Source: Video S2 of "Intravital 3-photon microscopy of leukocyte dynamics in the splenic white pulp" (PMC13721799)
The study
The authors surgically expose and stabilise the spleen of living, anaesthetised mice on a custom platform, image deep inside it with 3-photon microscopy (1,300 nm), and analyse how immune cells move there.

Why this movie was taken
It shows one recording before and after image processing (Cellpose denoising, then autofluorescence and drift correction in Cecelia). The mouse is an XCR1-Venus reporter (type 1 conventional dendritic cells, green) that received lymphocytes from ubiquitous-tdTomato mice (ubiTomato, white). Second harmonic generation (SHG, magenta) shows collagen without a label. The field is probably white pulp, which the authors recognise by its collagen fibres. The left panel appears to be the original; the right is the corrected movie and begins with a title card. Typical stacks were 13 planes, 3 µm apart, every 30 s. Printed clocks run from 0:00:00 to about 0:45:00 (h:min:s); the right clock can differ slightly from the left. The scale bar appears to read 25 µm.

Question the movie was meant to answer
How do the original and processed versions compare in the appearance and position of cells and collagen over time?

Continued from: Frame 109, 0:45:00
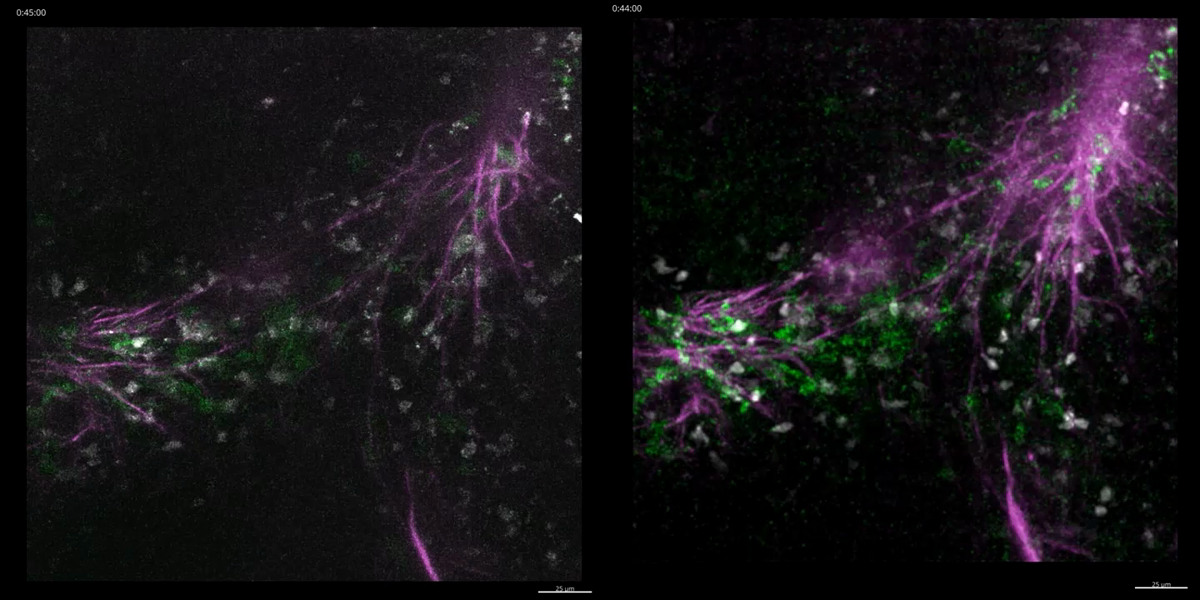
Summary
Splenic white pulp brings mobile lymphocytes past resident XCR1⁺ dendritic cells within a collagen-associated stroma. Here, dendritic-cell clusters largely kept their territory for 45 minutes while tomato-bearing lymphocytes exchanged around them. Some crawled at roughly 10 µm/min, a pace similar to T cells elsewhere. The clearest run followed the upper bundle's inner fibre: one lymphocyte, if correctly followed, covered nearly 65 µm in seven minutes (0:36:30 to 0:43:30), pausing and surging, probably on reticular stroma. Others lingered, each apparently a single cell: between the upper fibres for more than nine minutes (until 0:10:30), on the central cluster for about thirteen (0:11:00 to 0:24:00), and in the left bundle for nearly eighteen (about 0:27:00 to the end). Neighbours left the imaged volume within a minute. This mix fits antigen search with intermittent scanning, but antigen recognition was not shown. The dendritic cells, which carry the receptor for XCL1, did not move toward lymphocytes. Several pale granular bodies never moved and are probably autofluorescent macrophages rather than lymphocytes. Depth shifts, notably around 0:32:00 to 0:37:00, mean that some apparent arrivals and departures may not be real.

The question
The movie answers this partly: clearly for collagen position, less so for cell signals. In the original, the tissue drifts steadily by about 10 µm over the recording (compare 0:00:00 and 0:45:00). In the corrected view, collagen stays within about 1 µm while the image border slides instead, as lateral registration should produce. Processing turns Venus haze into compact patches and sharpens many lymphocytes and fine fibres (0:22:00). Bright granular bodies in the original, such as the clump in the upper bundle, weaken but do not vanish, consistent with partial autofluorescence removal. Processing cannot replace missing signal: whenever the original grows faint (about 0:02:00 to 0:08:00 and 0:39:00 to 0:40:30), Venus speckle fills the empty flanks. Depth changes also remain. The corrected panel runs one minute behind, so views with the same printed clock, not the same frame, show the same moment.

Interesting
1. Lymphocyte stays ranged from under a minute to nearly eighteen, and some of the longest were among collagen fibres rather than on the densest Venus cluster. Long stays could mark stable scanning, confinement or dying cells. The range is fairly sure, but its cause is not. Three-dimensional tracking with a calcium or viability reporter, with and without antigen, would test it.

2. Lymphocytes ran along collagen in both directions, with pauses. In other work, T cells entering the spleen follow perivascular tracks mainly toward the T zone and lose that direction without CCR7 (PMC7237890). Two-way traffic here suggests local search rather than entry. I am moderately sure, as few cells were followed and identities can switch. Labelling reticular cells and comparing track angles with fibre angles, with and without CCR7 or integrin blockade, would test it.

3. Lymphocytes and XCR1⁺ cells mostly shared the band around and between the bundles, leaving the outer parts of the upper-left and lower-left flanks almost empty throughout. In the same study's red-pulp recording both cell types are scattered widely, so red pulp seems less likely than a B-cell follicle or poorly sampled tissue. The pattern is clear, but its meaning is a guess. Staining the same region for B-cell, T-cell and red-pulp markers, and transferring sorted T or B cells, would test it.

